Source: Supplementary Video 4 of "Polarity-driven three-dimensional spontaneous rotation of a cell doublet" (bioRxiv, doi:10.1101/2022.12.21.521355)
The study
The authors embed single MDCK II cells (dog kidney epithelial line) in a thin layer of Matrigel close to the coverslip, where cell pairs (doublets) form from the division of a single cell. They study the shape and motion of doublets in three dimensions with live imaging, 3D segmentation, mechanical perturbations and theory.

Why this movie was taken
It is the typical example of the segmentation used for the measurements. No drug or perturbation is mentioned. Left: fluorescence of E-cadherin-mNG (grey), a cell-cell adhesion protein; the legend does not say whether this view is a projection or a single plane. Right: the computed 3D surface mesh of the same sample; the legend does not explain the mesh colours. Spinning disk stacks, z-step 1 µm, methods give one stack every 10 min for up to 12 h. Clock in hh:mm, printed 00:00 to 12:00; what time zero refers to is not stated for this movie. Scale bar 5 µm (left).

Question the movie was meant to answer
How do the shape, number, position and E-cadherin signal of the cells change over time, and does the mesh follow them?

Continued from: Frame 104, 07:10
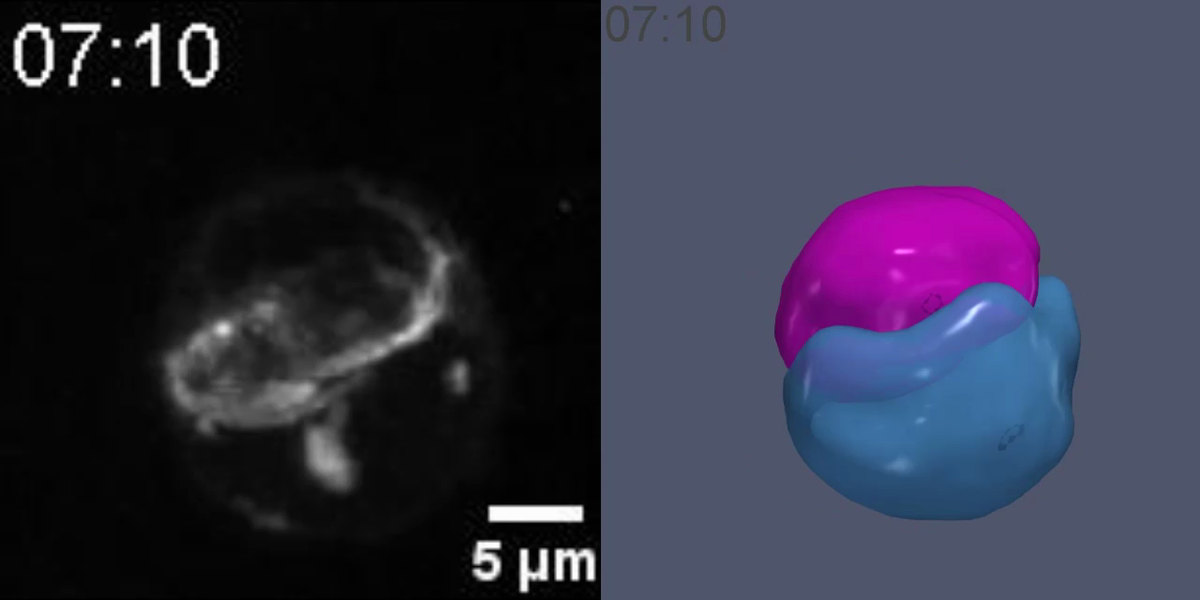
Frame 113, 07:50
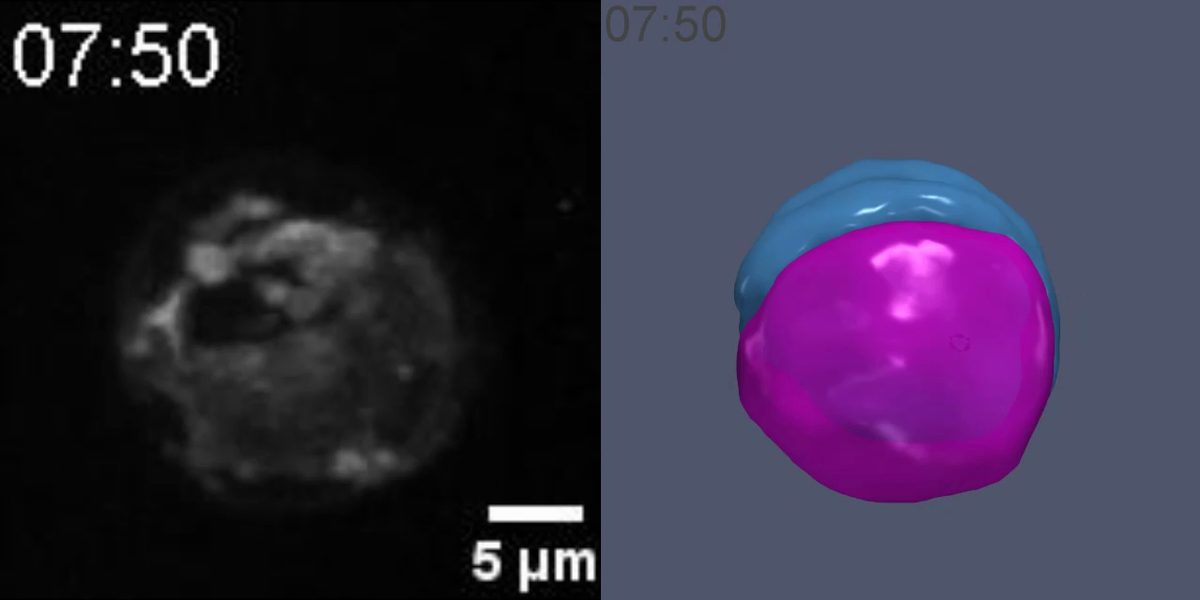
The doublet keeps tumbling in the same sense, so its torque persists. The daughter below and in front at 07:10 covers its sister by 07:20, swings round the side and up by 07:40, and lies behind and above by 07:50. That is roughly a half-turn in 40 min (about 4–5° per min), again by a sideways route, with little translation.

Near edge-on at 07:40, E-cadherin narrows to a thin line mid-contact and fans out at both ends, as a twisted sheet would. This strengthens the case for opposed bulges, though unequal tension or protrusion as their cause remains a guess.

The cadherin-poor domain persists at 07:20, 07:30 and 07:50 but is often clearly off-centre, so calling it the ring's centre was too simple.

By 07:40 several puncta replace the single conspicuous cluster in its usual daughter, and dimmer patches appear in the sister. The pool may be dispersing by trafficking, but this viewing angle could also reveal separate clusters.

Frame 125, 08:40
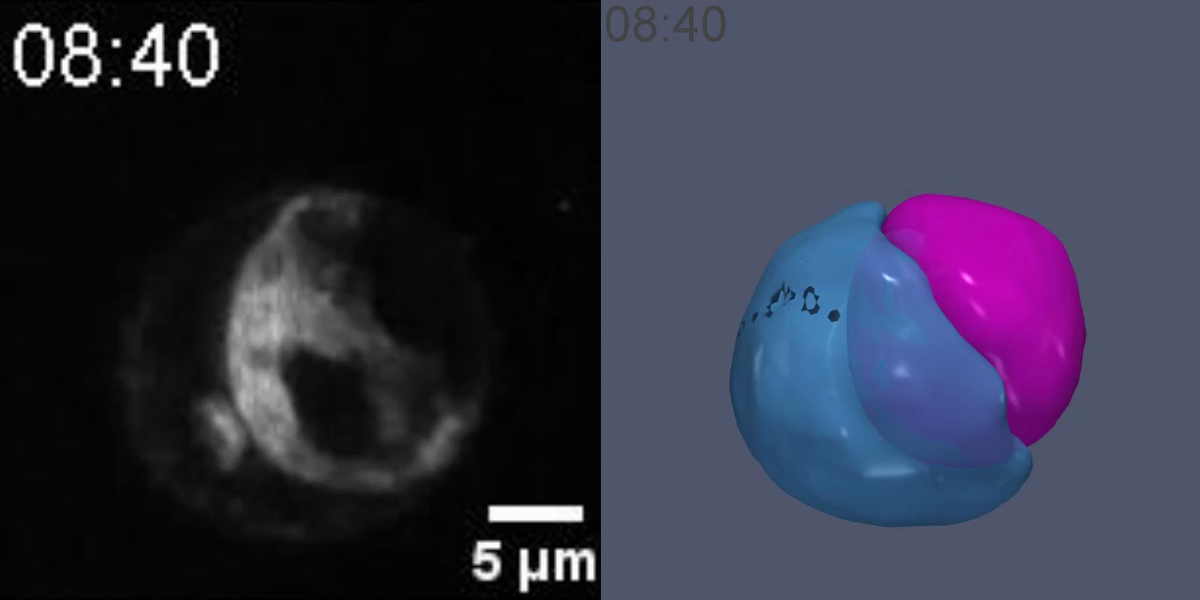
The doublet keeps rotating, but its axis wanders and the pace looks uneven. The daughter behind and above at 07:50 swings round the side and is in front and below by 08:20, roughly a half-turn in 30 min. It shifts little by 08:30, then moves sideways by 08:40. The pair may have slowed briefly, or turned partly about the axis joining the daughters, which hardly changes their overlap. Either suggests traction that is sustained but not fixed in direction.

E-cadherin still surrounds an off-centre hole, about 5–7 µm wide at 08:00 and 08:30; at 08:20, seen tilted, only small gaps show. The contact carries its fold, with a wavy boundary at 08:40.

At 08:10 two compact E-cadherin bodies lie about 2 and 5 µm from the junction, inside their usual daughter, and later views show one large cluster there. This argues against the pool dispersing, as I suggested at 07:50. It also weakens the idea of directed trafficking to the hole, since their closeness was at least partly projection.

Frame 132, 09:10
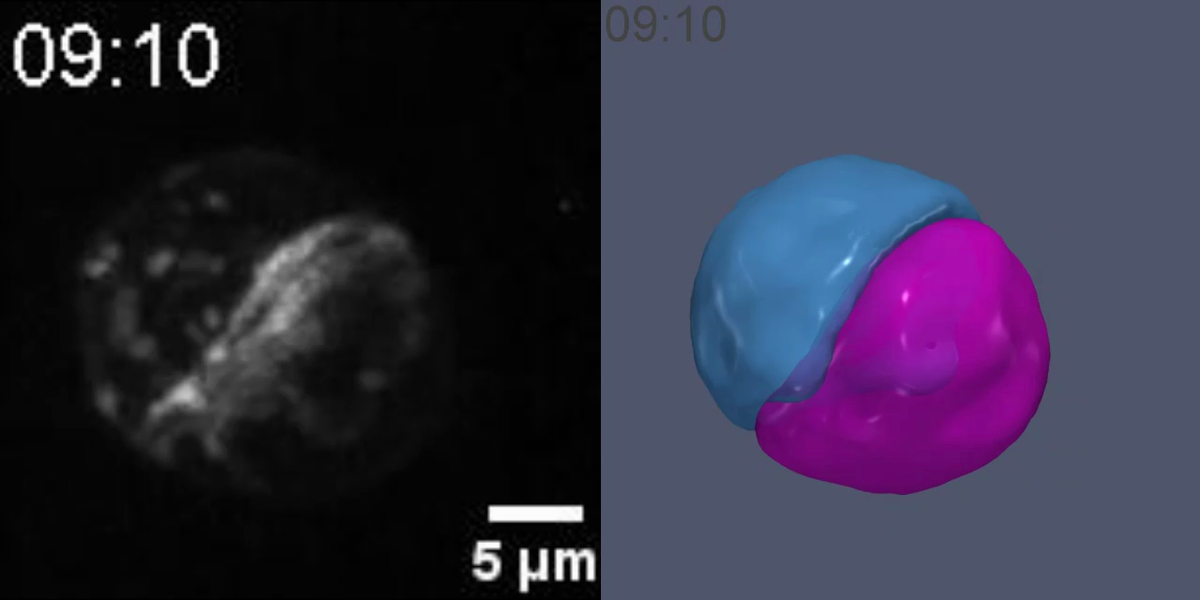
The doublet keeps turning but now mainly within the view plane, about 60–70° in 30 min, as the contact swings from near-vertical to oblique. Seen this way it is slower than the earlier ~5° per min, although some tilt is hidden. The pair also shifts about 2–3 µm, so traction probably still acts, now differently directed.

Inside its usual daughter, the large E-cadherin cluster is still compact at 08:50, with small puncta nearby; by 09:00 and 09:10 many small puncta spread across roughly 10 µm. This is better evidence for dispersal than at 07:50, so my rejection of it then holds only for that moment. Endosomal or Golgi pools losing their central organisation would fit, as happens in early mitosis in other cells, but no DNA or spindle marker tests this.

The contact's hole narrows to a slit at 08:50 and has no clear closed rim by 09:10, while cadherin becomes streaky and frays at its lower end. Tilt or junction remodelling could explain this. The mesh perforations at 09:00 vanish by 09:10, so they are probably errors.

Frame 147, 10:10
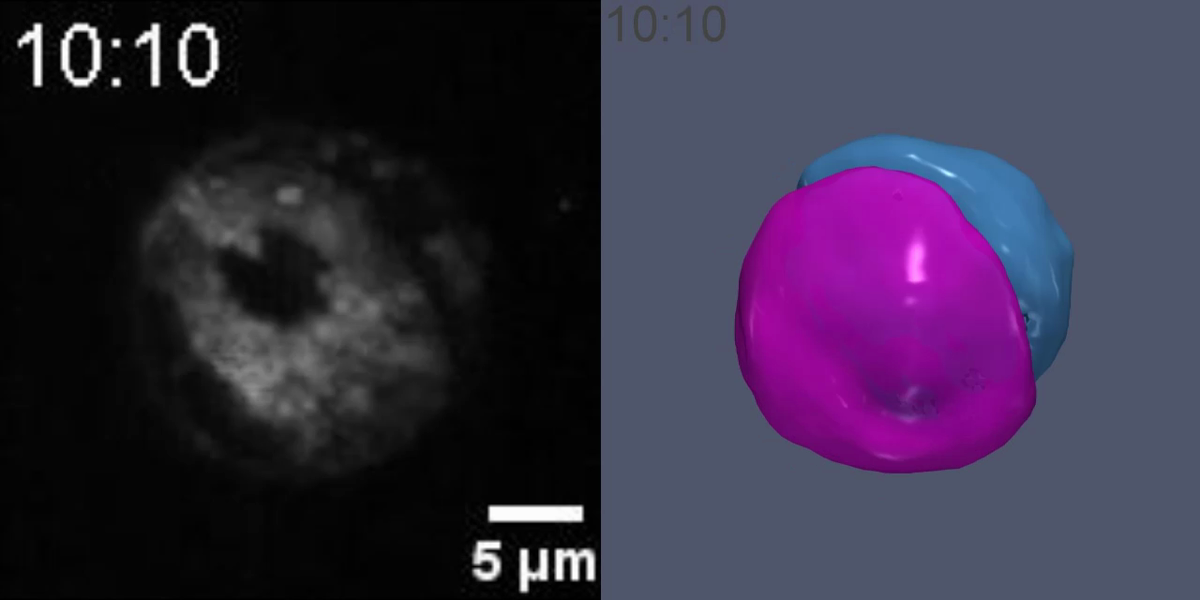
The doublet is still rotating but has slowed, so its net torque is probably weaker or more closely balanced by resistance. The contact edge swings about 100° within the view plane in an hour (under 2° per min), in the same sense as just before, while the puncta-rich daughter gradually tips behind its sister. The earlier 5° per min tumble would have given most of a full turn. The pair shifts only about 2–3 µm.

As the contact tips toward face-on, its E-cadherin-poor hole opens from a slit at 09:20 to a rounded gap 5–6 µm wide by 10:00. The hole's absence at 09:10 was therefore probably tilt, not junction remodelling. E-cadherin now fills a broad, streaky sheet around the hole and is no brighter at the outer edge, unlike the bright rims at 07:00–07:20. Junctional cadherin has therefore probably spread inward from the rim while staying out of the hole, though viewing angle also differs; apical identity remains untested.

The puncta stay scattered through 09:50, supporting real dispersal, though fewer are visible once that daughter lies behind. No division follows within about 70 min, which weakens the early-mitosis explanation and makes slower endosomal or Golgi reorganisation more plausible.

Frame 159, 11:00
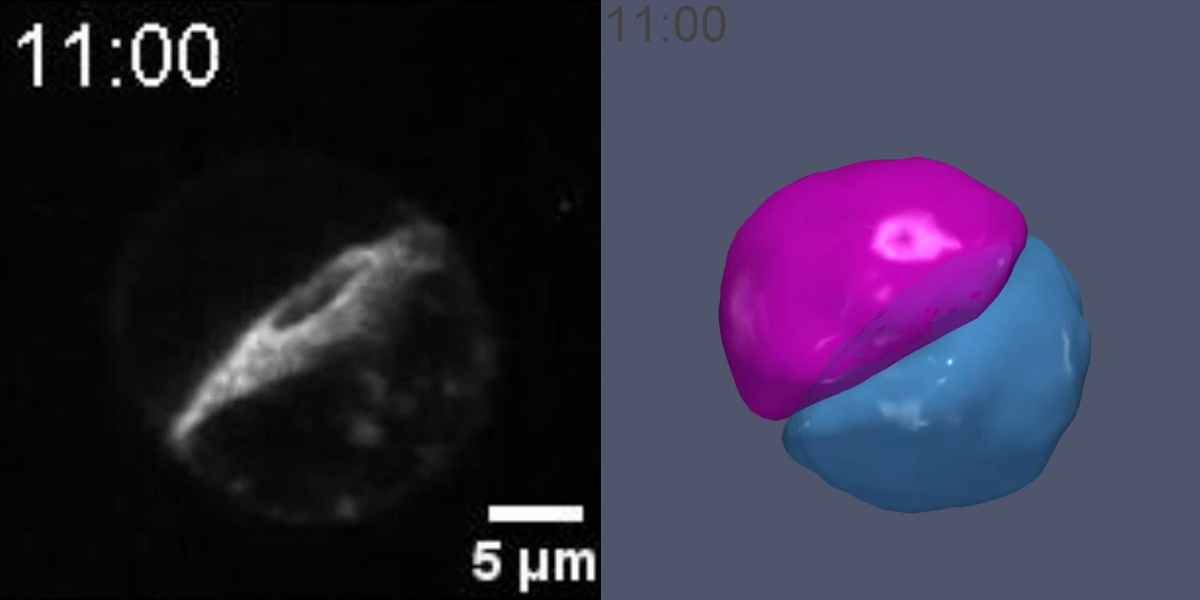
The doublet is still rotating slowly in the same sense within the view plane, so a weak net torque persists. The puncta-rich daughter behind and above at 10:10 swings to the side by 10:30 and lies below by 11:00. Swing and tilt together make roughly 80–100° in 50 min, near 2° per min, so the earlier tumble has not returned.

As the contact tips edge-on, its E-cadherin hole foreshortens from a rounded 5 µm gap to a narrow slit, again marking a stable domain. The contact spans about 18 µm, more than the 16 µm of 02:10 but no more than at 05:00, so it widened early and has not measurably expanded since. It is wavy at 10:20 but straighter by 11:00, with one thin and one fanned end. A flatter fold during slow rotation would fit a shared cause, but one view is weak evidence.

A thin E-cadherin spike leaves the contact margin at 10:20–10:30 and is gone by 10:40, possibly a protrusion over the sister. Several separate clusters, dimmer by 11:00, remain inside the puncta-rich daughter.

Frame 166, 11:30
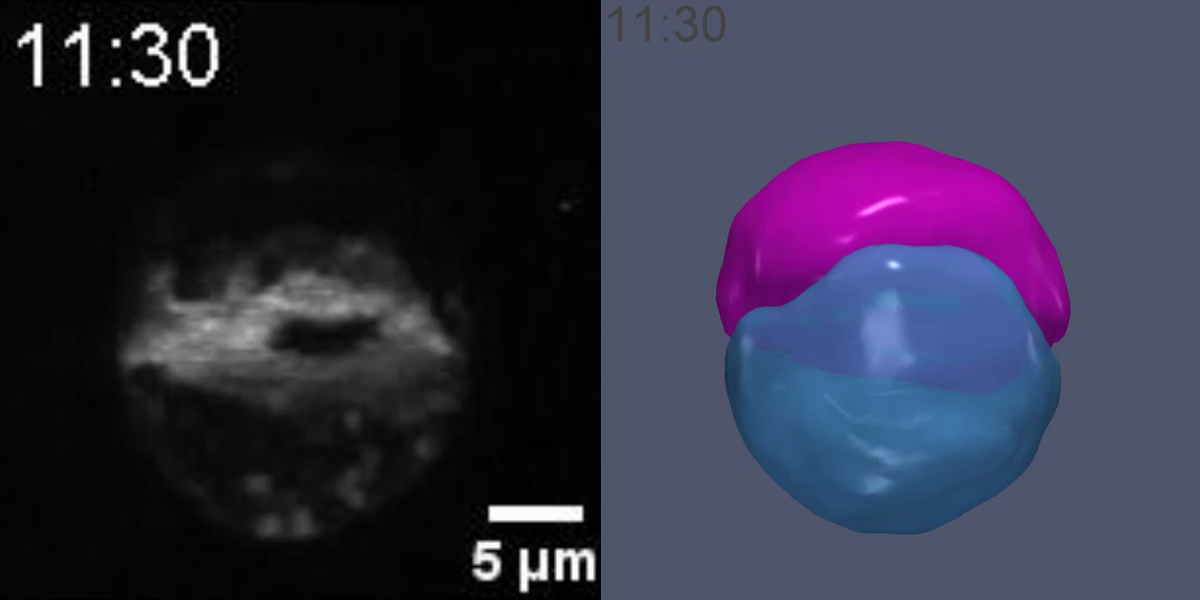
The doublet keeps turning in the same sense, but its rotation is again tipping out of the view plane, so the traction still acts while its net direction shifts. The contact swings about 35–40° in 30 min, passes edge-on at 11:10, and by 11:30 the puncta-rich daughter lies below and in front of its sister. The combined turn is roughly 2° per min, still well below the early tumble.

Edge-on, E-cadherin forms a nearly straight line 17–18 µm long, about the span already reached at 05:00, so the contact area looks settled. It arches into the upper daughter by 11:20, however, so the flattening I linked to slow rotation was at most partial.

The E-cadherin hole is hidden edge-on, then reopens, about 6 µm long and off-centre. The contact's upper margin becomes jagged, with short strands reaching over the sister; these may be protrusions, but actin is unlabelled. The puncta are again distinct and gather at their cell's outer side, away from the junction, so their dimming at 11:00 was not loss.

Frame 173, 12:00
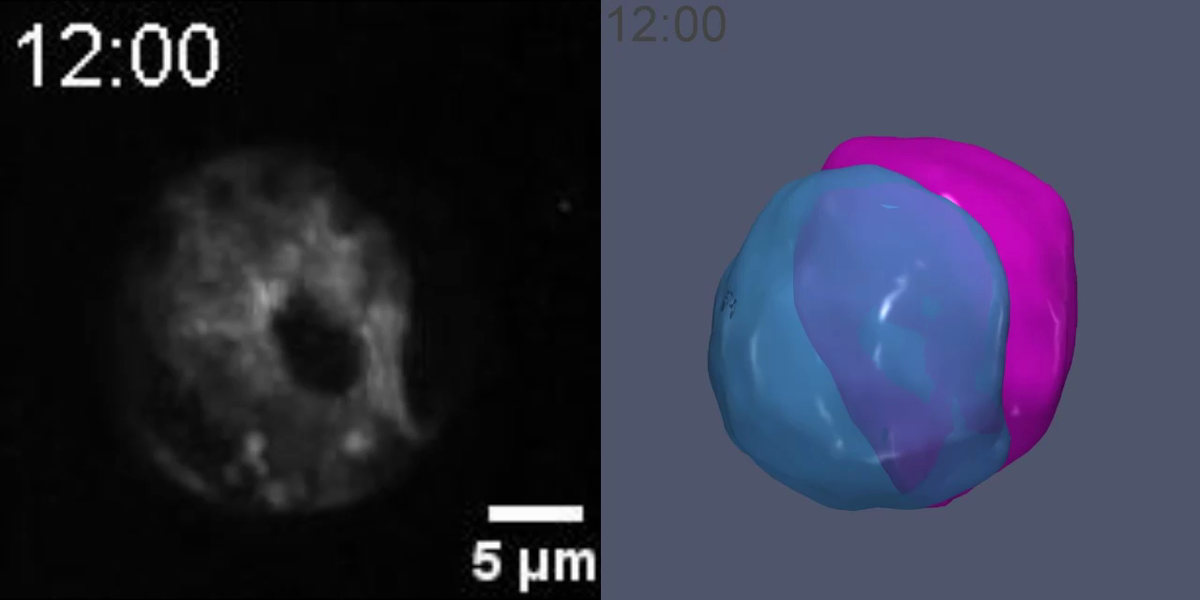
The doublet is still turning about 2° per min, so traction persists to the end of the movie without the early fast tumble returning. The puncta-rich daughter swings sideways and forward until it covers much of its sister, roughly 50–60° in 30 min, with little translation.

This tips the contact toward face-on, and its E-cadherin hole opens from a 6 by 2 µm slit to a gap of about 6 by 4 µm. The gap has now endured for about 7 h of turning, arguing for an actively maintained junctional domain; nascent apical identity is still unproven here. The sheet dims partly because it is no longer viewed along its length; the sharper dip at 11:50 recovers within 10 min, so it is probably an imaging effect.

Large puncta stay near the daughter's lower margin as she comes forward, so my placing them at her outer side was too simple.

Neither daughter has divided, and the mesh tracks both apart from small perforations.

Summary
A single MDCK cell became a rotating doublet joined by an E-cadherin junction. It divided between 01:00 and 01:10, a cadherin streak marked the contact by 01:20, and the waist between the daughters had become shallow by 02:10. Adhesion and lowered contact tension probably drove this compaction. The pair then tumbled as a unit, at about 2° per min until 02:50 and roughly 5° per min (about five turns) until about 08:20, barely translating. It later turned mainly within the view plane at about 2° per min, with a wandering axis, until 12:00. Such rotation requires torque against the gel, probably from integrin-based traction directed differently in each daughter; neither actomyosin nor matrix was visible here, but the study reports that blebbistatin stops another doublet. The contact carried a bend, resolved as an S-shaped fold at 06:30–06:40, which may reflect the asymmetry behind that torque. E-cadherin was at times enriched at the contact rim up to about 07:20, later filled a broad sheet, and surrounded a lasting gap throughout. Neither daughter had divided by 12:00.

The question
The movie answers it partly. Cell number is clear: one until 01:00, two from 01:10, still two at 12:00. Position is also clear: the daughters exchange places repeatedly (03:20, 06:50) and then turn more slowly (09:10 onward). E-cadherin moves from mostly internal clusters to a prominent junction with a gap, but tilt and unspecified projection prevent reliable intensity comparisons. Shape changes from a sphere to a pinched pair, then a compact doublet with a folded contact, which spans about 16 µm at 02:10, about 18 µm by 05:00 and no more afterwards. The mesh follows exchanges and most outlines well, but falls short of the lower daughter's free edge at 02:10, separates the daughters only once cadherin marks the contact, and has transient notches or perforations (03:20, 06:00, 09:00).

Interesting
1. The contact develops an E-cadherin-poor hole, suspected at 03:20, clear by 05:10 and about 6 by 4 µm at 12:00. I am confident that it is real and turns with the pair. It is probably a nascent apical site: in sister doublets podocalyxin fills such gaps and F-actin clusters at them, as expected of MDCK pairs [PMC4822036], but this doublet lacks the markers. Podocalyxin and ZO-1 imaged during rotation would settle it.

2. The daughters inherit E-cadherin pools unequally at division, about seven to one, and the richer daughter's large cluster scatters around 09:00, near the slowdown. Unequal inheritance is fairly certain, the dispersal moderately so, and any link to rotation speculative. Rab11 and Golgi markers in many doublets, then blocking recycling, would test it.

3. The S-shaped fold suggests opposed bulges, with tension or protrusion differing locally in each daughter. I am fairly confident of the fold, and the study describes yin-yang contacts that deform more during faster rotation, but the cause is a guess here; flattening during slow rotation was not sustained. Myosin and actin reporters, with local laser ablation or optogenetic RhoA activation, could test whether this asymmetry bends the contact and drives rotation.

